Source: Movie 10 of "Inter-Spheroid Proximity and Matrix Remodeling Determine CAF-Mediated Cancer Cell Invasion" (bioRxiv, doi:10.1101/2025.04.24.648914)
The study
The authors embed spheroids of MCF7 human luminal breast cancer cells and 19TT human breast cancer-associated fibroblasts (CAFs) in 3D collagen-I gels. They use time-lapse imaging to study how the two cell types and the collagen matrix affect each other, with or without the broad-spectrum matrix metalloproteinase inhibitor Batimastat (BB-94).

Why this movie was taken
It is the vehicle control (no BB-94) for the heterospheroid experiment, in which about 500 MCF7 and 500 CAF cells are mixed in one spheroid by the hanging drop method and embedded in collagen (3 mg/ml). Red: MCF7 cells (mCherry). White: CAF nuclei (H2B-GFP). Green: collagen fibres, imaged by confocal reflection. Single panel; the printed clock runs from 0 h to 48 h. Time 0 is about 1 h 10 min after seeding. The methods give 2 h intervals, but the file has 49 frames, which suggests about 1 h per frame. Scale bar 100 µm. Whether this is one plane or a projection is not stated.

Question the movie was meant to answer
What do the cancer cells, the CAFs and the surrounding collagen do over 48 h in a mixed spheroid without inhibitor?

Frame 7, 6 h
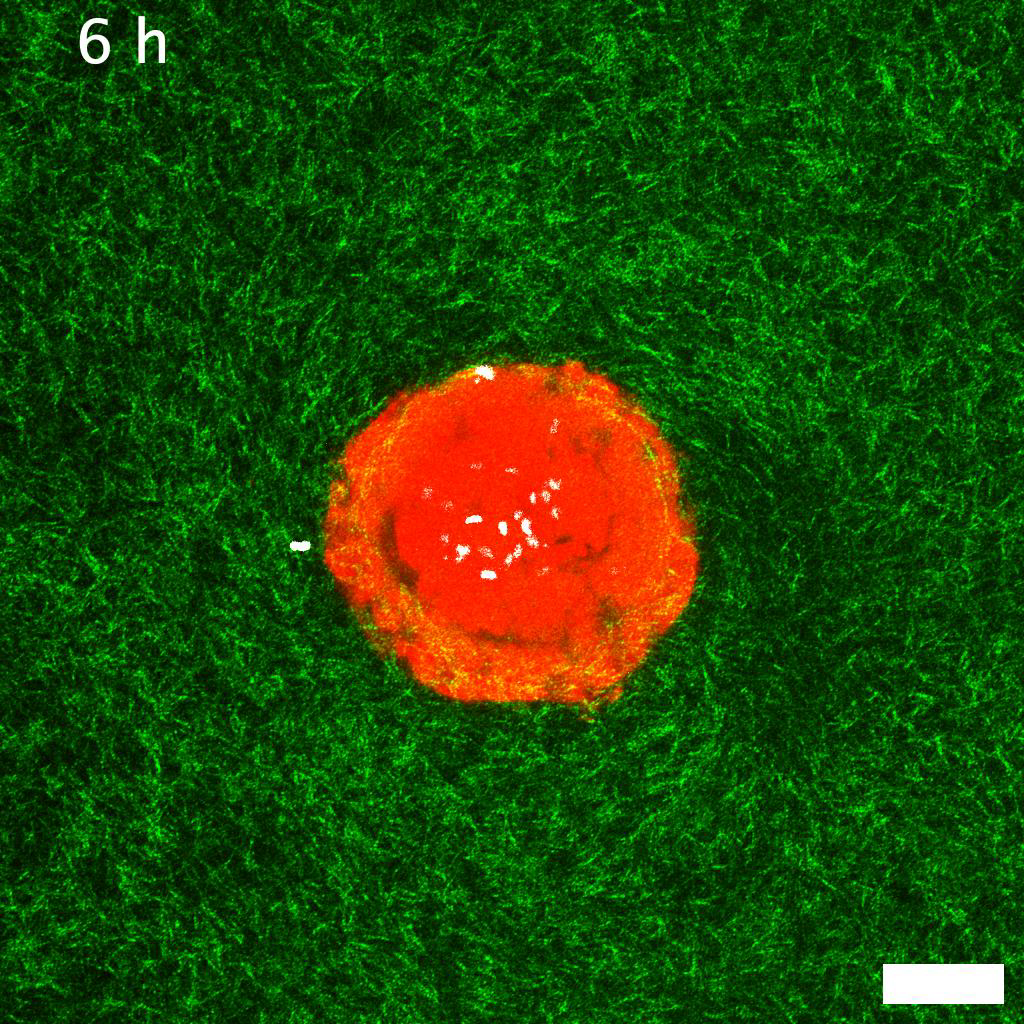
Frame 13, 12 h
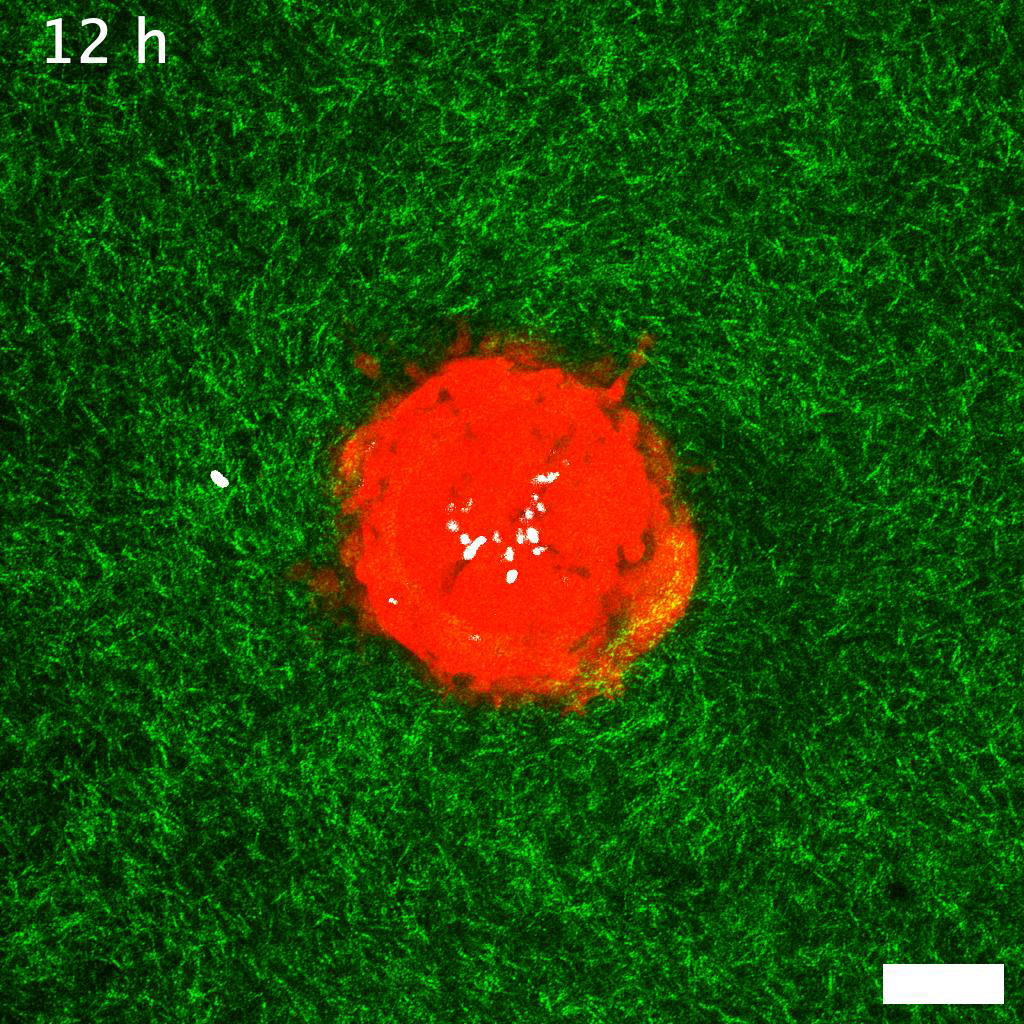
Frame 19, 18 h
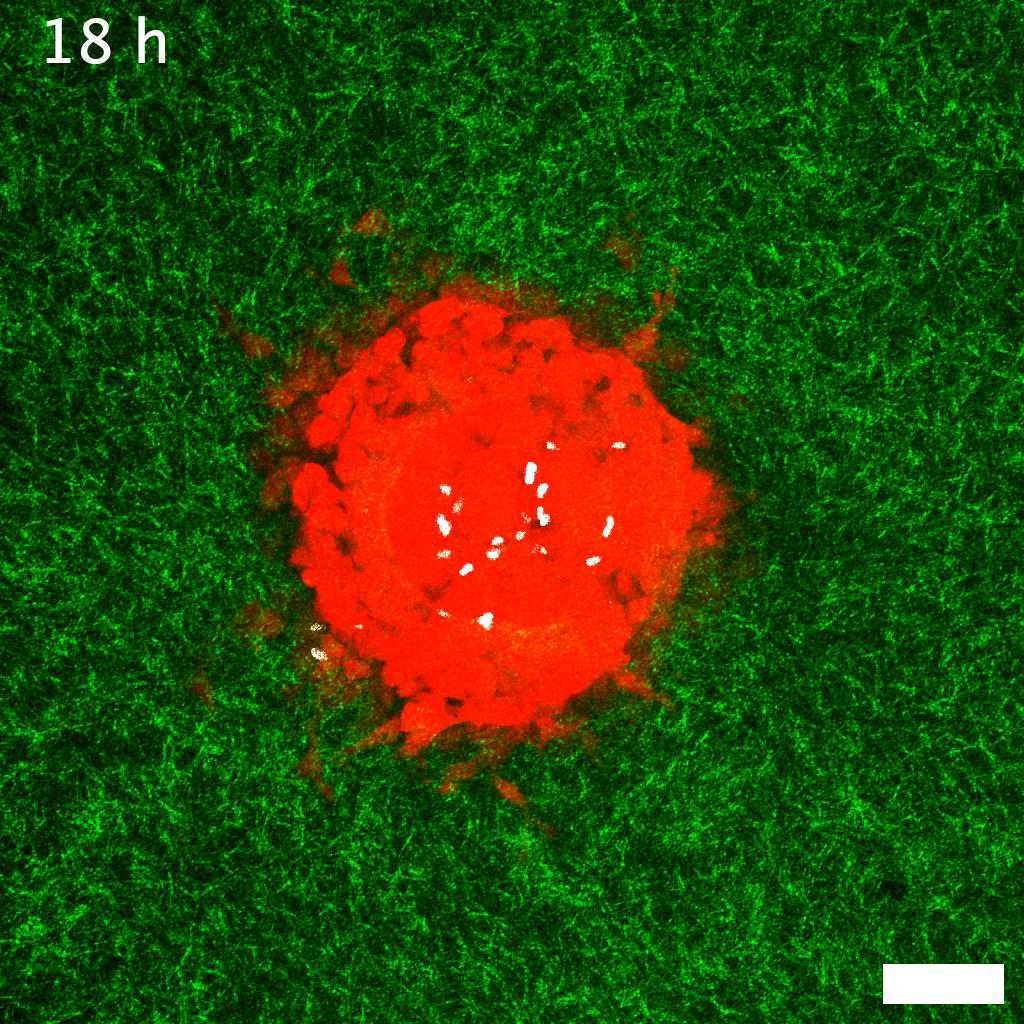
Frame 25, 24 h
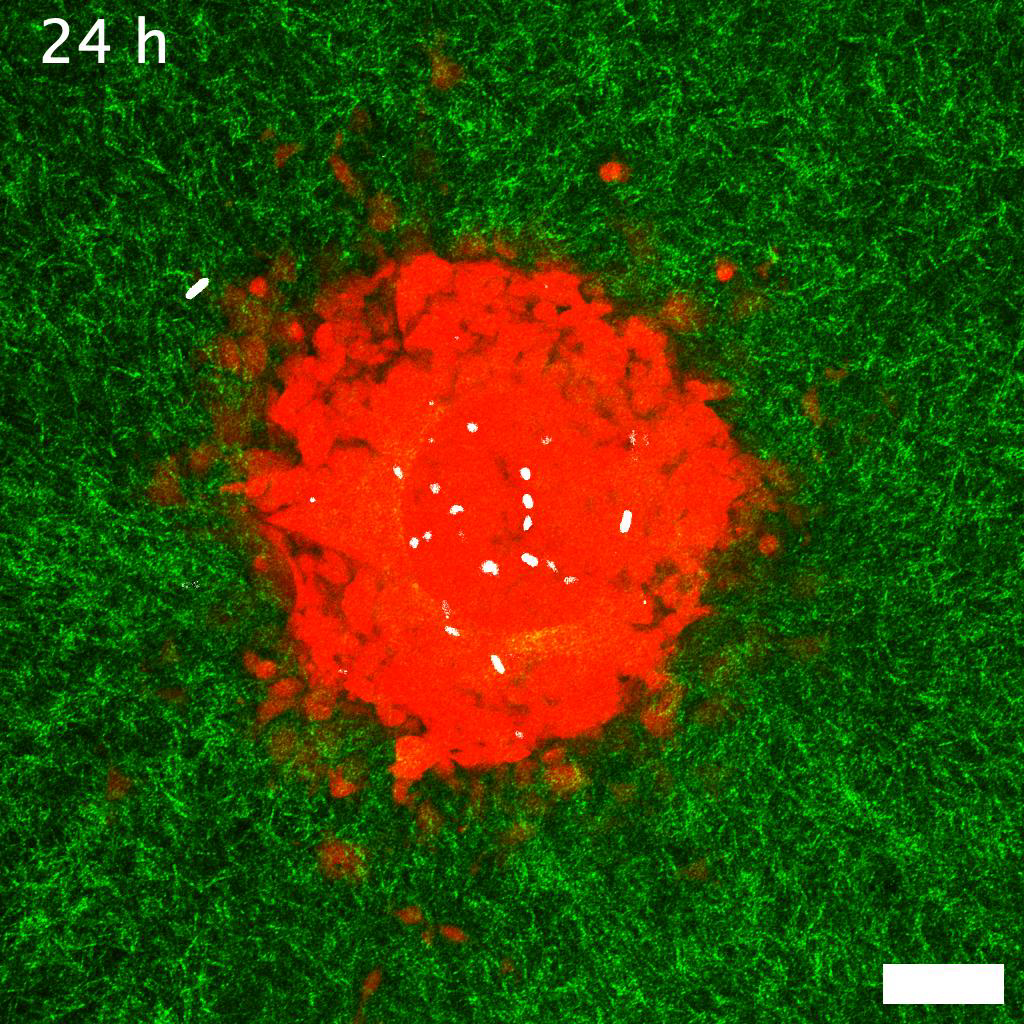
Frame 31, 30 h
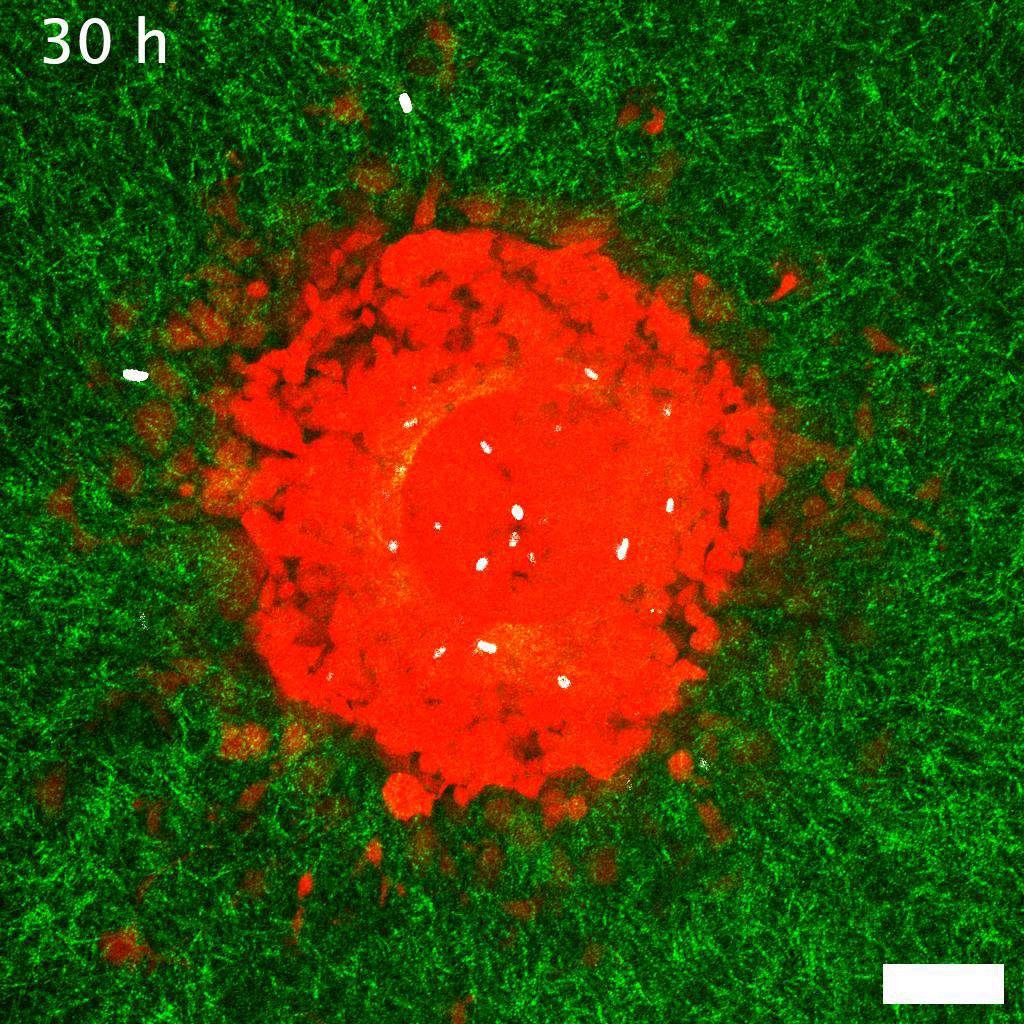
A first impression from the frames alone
The spreading front may start beneath the spheroid and overrun the original rim, like tissue wetting a surface. Seen: at 4-8 h a dark crescent opens inside the spheroid and outlines a dense, fibre-free disc about 180-200 µm wide, while the outer band stays overlaid by fibre-like reflection. The disc then grows through that band (9-13 h). By about 16 h it has replaced nearly all of it, last on the side where collagen later brightens, and it continues as the main front. Radius goes from roughly 95 µm at 8 h to 205 at 24 h and 320 at 48 h, with no clear step at the old rim. Inference: the front may not be the spheroid edge invading collagen. It may be a contact footprint spreading along glass or a gel boundary under an overhanging spheroid. Area growth would then report wetting more than 3D invasion. Focal drift between about 9 and 13 h could produce part of this.

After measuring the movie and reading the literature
Spheroid front starts inside its original outline
In one mixed tumour-fibroblast spheroid, the area cleared of collagen and the bright cell layer grew out from inside the spheroid's visible outline and passed it while the outline stood still; whether the cells followed a surface, a seam in the gel or dissolved their way is untested.

What is missing comes first. Nothing here gives a side view, so whether the front lies on glass, on a gel seam or at mid-height cannot be measured. The order of events below is from one spheroid, and the only comparable movie, with the MMP inhibitor BB-94, shows the reverse order.

The observation itself holds. At 8 h a dark gap separates a smooth inner disc, radius 100 µm, from an outer band ending near 145 µm, along 102 of 120 rays. The band is covered by in-focus fibres: over 0-8 h the fibre-free hole has a radius of 99-111 µm while red extends to 144-147 µm. Rim and collagen plane are therefore at different depths. In 65 of 68 rays the hole reaches the old rim before the red front moves 10 µm beyond it; 3 tie and none goes the other way. Meanwhile red area falls 11% between 6 and 10 h. The front then advances at 4-5 µm/h. A reflective ring stays around the core to 48 h, so cells pass beyond the core and the disc does not simply swell.

A focus jump is not seen, although the fibre pattern does change slowly, and no section of a 144 µm sphere reaches 300 µm.

The interpretation is partly supported. A front starting at another level than the rim is the best reading for this spheroid, about 65%. That it lies beneath is inferred from which cells darken the fibres and from an assumed inverted microscope. Wetting is untested. Glass is unlikely because a 100 µL collagen bed lies below. A seam between bed and top gel is expected from the protocol but not visible. BB-94 strongly restricts expansion, unlike seam migration of melanoma spheroids, which persisted without proteolysis (PMC10753497).

Several measurements count against a strong claim. In BB-94, 71 of 72 rays show the same overlap, yet red advances first in 56 of 63, and the hole later reaches 228 µm against 178 µm of red. Hole size is thus not a clean measure of degradation or of cell position. The notch detector also fires in other spheroids, red is half saturated, and shading could not be separated from degradation.

The paper plots area (Fig. 6D) and skips 4-16 h in Fig. 6A. What is left as new is the time order in one MCF7/CAF spheroid and the warning that a maximum-projection area may compare outlines at two depths. XZ reslices of the existing stacks at 6, 12 and 24 h would settle it.

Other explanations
1. Focus drift or plane switching (about 7%). For: slow pattern loss in Movies 10 and 11 while Movie 1 stays at 0.73 at 48 h. Against: no step at 9-13 h; going from a 92 to a 144 µm section of a 144 µm sphere needs about 110 µm of shift against 20 µm slices; no section of that sphere exceeds 144 µm; similar pattern loss in Movie 11 without the same overrun.
2. Ordinary all-round 3D expansion seen off-equator (about 25%). For: simplest; dim cells leave at several levels; Movie 11 red spreads first at the rim. Against: rim stalled for hours while the hole grew in 65 of 68 rays. A brighter layer could hide later equatorial growth.
3. Seam between the two gels as the path (about 20%, can coexist with the favoured geometry). For: two-step embedding, near-constant speed. Against: BB-94 strongly restricts expansion, whereas seam migration stayed effective without proteolysis in PMC10753497; no seam visible.
4. Wetting of glass (about 5%). Against: 100 µL collagen bed below; fibres in focus at the plane.
5. Shading rather than degradation explains the hole: not excluded. Dimming leads the red edge by a median 11-15 µm at 14-32 h, and at 20 h in 46 of 72 rays by >10 µm. If shading by dim cells at another level moves the hole edge, the 65/68 count still shows something advancing at or before the plane ahead of the rim, but not tissue filling the plane.

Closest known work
Nearest: PMC10753497 (opened). MV3 melanoma spheroids between two sequential collagen gels spread as a sheet along the seam, up to about 400 µm, and still do so when collagen degradation is inhibited. Same: spheroid between bed and top gel. Differs: 6 mg/ml with a visible cleft (less prominent at 2 mg/ml), side views, no CAFs; here BB-94 strongly restricts expansion.
PMC12442610 (opened): breast spheroids wet coated glass with a spreading foot. Differs: no overlying collagen.
PMC10875056 (opened): MCF7 spheroids embedded by a two-layer collagen method, growth read as area. Differs: no CAFs; no foot or seam in passages read.
PMC11665421 (abstract only): spheroid expansion rate in collagen correlated with MMP1.
Left as new: only the time order in one MCF7/CAF spheroid, and its consequence for the area index.

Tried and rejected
- Repeat of the overrun in Movie 11: failed; red advances first in 56 of 63 scorable rays and the hole never reaches the old rim in 8. My earlier description of a slower repeat was wrong and is withdrawn.
- Focus jump at 9-13 h: not found; Movie 3 shows the measure detects change, Movie 1 that it can stay stable.
- Full-stack projection of the CAF channel: unlikely, an isolated nucleus dims and shrinks from 15 to 19 h. Not decisive for red.
- Dimmed but persistent fibres behind the front (would prove shading): correlation falls to noise, about 0.2; inconclusive.
- Gel pushed outward: not seen; motion is inward (sign checked).
- The disc as one object growing to 300 µm: not supported, because the ring around the core stays put.
- Notch count as a specific marker: weak (Movies 1 and 11).
- Hole fit after about 33 h: unreliable because of the inner ring.
- Any XZ test: cannot be run on these files.

